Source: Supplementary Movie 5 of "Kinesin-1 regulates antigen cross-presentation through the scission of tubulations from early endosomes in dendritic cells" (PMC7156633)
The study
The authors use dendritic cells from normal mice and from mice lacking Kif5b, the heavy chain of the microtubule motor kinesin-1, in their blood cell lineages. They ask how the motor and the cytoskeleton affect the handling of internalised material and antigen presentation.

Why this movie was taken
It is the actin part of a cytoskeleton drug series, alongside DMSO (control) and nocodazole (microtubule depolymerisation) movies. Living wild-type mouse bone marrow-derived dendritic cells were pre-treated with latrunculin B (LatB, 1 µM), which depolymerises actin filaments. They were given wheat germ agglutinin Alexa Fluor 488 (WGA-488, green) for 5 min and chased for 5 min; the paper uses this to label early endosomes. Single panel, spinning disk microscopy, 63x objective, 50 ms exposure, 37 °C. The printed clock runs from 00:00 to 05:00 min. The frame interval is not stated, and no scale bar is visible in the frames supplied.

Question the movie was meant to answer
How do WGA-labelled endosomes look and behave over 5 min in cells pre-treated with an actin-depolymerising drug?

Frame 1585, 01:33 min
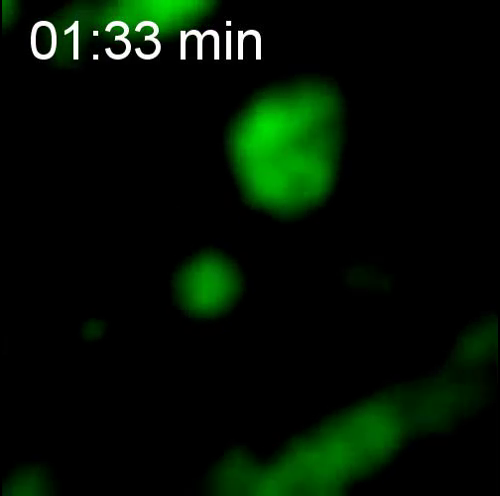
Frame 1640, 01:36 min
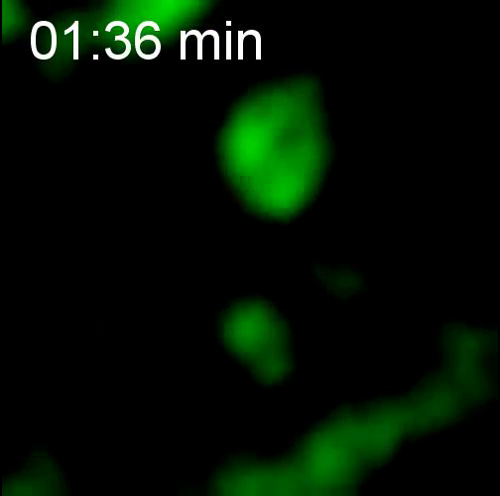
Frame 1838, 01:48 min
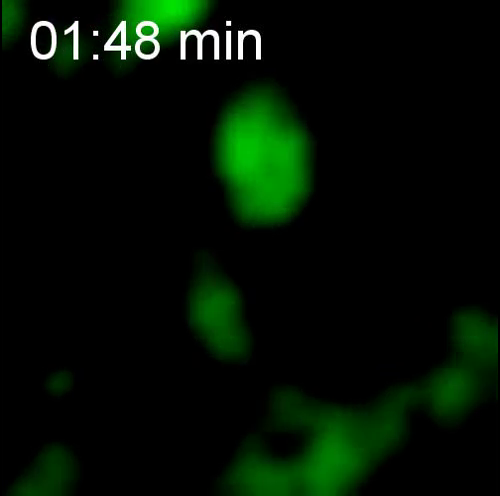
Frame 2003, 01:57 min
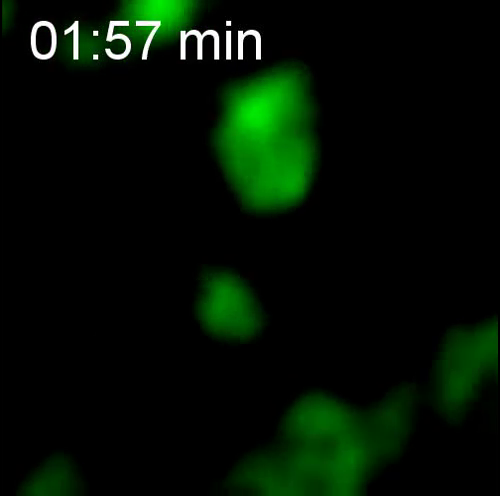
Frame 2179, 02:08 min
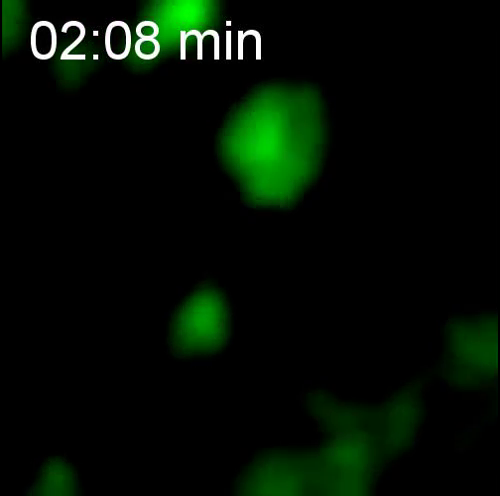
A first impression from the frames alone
A thread joins vesicle to ribbon, disappears, and an arm grows at the landing site. Seen: a small tip near the ribbon, a dim continuous thread for about half a second at 107 s, then a spur at the same place that becomes an arm around a dark gap by 01:48 and a blunt finger by 01:51. Inference: a tubule from the vesicle was captured and severed, handing membrane to the ribbon, or the ribbon itself extended a tubule. Severing would be notable because actin is thought to help endosomal tubule scission in other cells.

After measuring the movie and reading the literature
Endosome thread touches neighbour, then vanishes, despite latrunculin
Once, in one cell treated with a drug that dissolves actin, a small endosome put out a thin thread whose swollen tip reached a neighbouring labelled structure and vanished within about a second or two; a large arm then rose there, but it held about twelve times more signal than the thread's tip.

First, what could not be tested: whether the thread was cut, whether membrane passed, whether actin was gone in this live cell, and what the ribbon is. What follows rests on one event in one cell.

The reported sequence is real. A faint stub appears under the small vesicle at frame 1801. Half a second later it is a thread ending in a swollen tip that has not reached the ribbon; at 1819 the tip touches and the thread has thinned; at 1828 the gap is black and a dim spur lies where the tip had been. The gap reads zero before and after, so the thread's 4-7 grey levels are not noise. The order shows that the vesicle made the thread.

The thread did not build the arm. The arm's box signal climbs from 24k to 157k in about 3.5 s, whereas the tip held about 12k, and the vesicle lost nothing on that scale. A handover of the tip alone lies below the noise.

Are contact and arm linked? The ribbon's edge rises this strongly only 9 times, in 2.8% of time-place windows. That favours a link, but the event was picked after viewing and a bump was already nearby. At least three other rises are vesicles meeting the ribbon, so the arm could be a second vesicle or ribbon entering focus. The thread may also have retracted: a pointed tail remains on the vesicle, and its later jump is not recoil.

The ribbon may be the cell surface, because WGA marks the rim of LatB cells in Supplementary Fig. 12.

In LatB a second vesicle joins the ribbon by a wider neck and side branches occur. Bridges appear in DMSO, untreated and knockout movies and in 0 of 565 nocodazole frames; with one movie each, and few objects in nocodazole, this is no comparison of rates.

The paper says LatB cells show an absence of tubule formation and cites this movie. Fig. 7c, sampled every 25 s, steps over the event; Fig. 7e, with 17 cells near zero, has an axis and legend naming different quantities. One thread does not contradict a large reduction, but 'absence' is too strong for this cell. HeLa cells in LatB likewise keep 'few short tubules' (PMC3098849), and brief endosome contacts are known (PMC9359993).

I judge it a small, genuine exception of a known kind, not evidence of actin-free scission or of transfer that builds the arm.

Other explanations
(1) Severed tubule supplies the arm: came out against (12k versus 157k; no such vesicle loss). Handover of the bulb alone remains possible and untestable. (2) Ribbon extended the thread: about 5%; stub and bulb order speak against it. (3) Thread retracted or left focus instead of breaking: about 35%. The vesicle's jump at 1846-1855 comes late and with a tail on its far side, so it is no sign of recoil. (4) The arm is ribbon, or another vesicle, entering the focal plane: about 45%. Summed ribbon plus arm rises while the remainder stays at 780-893k, which fits entry into focus. At least 3 of the 8 other rises (1081, 3439, 3574) are vesicles meeting the ribbon (41 and the supplied frames at 01:04), so an arm-like bump can be a docking vesicle. (5) The ribbon is the cell surface and not an endosome: about 35%; Supplementary Fig. 12a, b shows WGA on the rim of LatB cells. The event would then be endosome-to-surface contact. (6) Incomplete LatB action in this cell: not excluded; phalloidin is lost in the fixed LatB cell shown. (7) Noise or compression: under 3%.

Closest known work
Nearest: PMC3098849 (passages read): HeLa, 5 ug/ml LatB, live imaging every 2 s; endosomes fuse into enlarged ones 'with few short tubules'. Same: early endosomes, LatB, few short tubules remain. Differs: cell type, dose, cargo; no tubule-to-neighbour contact in the passages read. PMC9359993 (passages read): FERARI kiss-and-run of Rab5 and Rab11 vesicles with tubular sorting endosomes. Same: brief contact then parting. Differs: no latrunculin in the passages read. PMC8047104 (passages read): review, WASH-Arp2/3 actin with dynein promotes scission. PMC9274145, PMC3380866 (abstracts only): endosomal actin confines bud fission; actin loss enlarges endosomes. PMC7156633: source paper. Left as new: one LatB-treated dendritic cell in which a tubule tip reaches a neighbour and the thread is lost within about 1-2 s, in a movie cited for absence of tubules.

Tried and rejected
Neck search 1 gave no output and search 2 missed the thread, so neither counts. Search 3 flags 1810 and 1819 but misses the wide necks at 3448-3475. Vesicle-loss test: noise (32k) exceeds the bulb (12k), so uninformative for a small handover. Recoil as proof of severing: rejected. Full-rate kymograph impossible with every-9th-frame decoding. Rise-rate test: the edge rises mix arms with docking vesicles; those at 2818, 3223, 3727, 4096 and 4339 were not inspected individually.

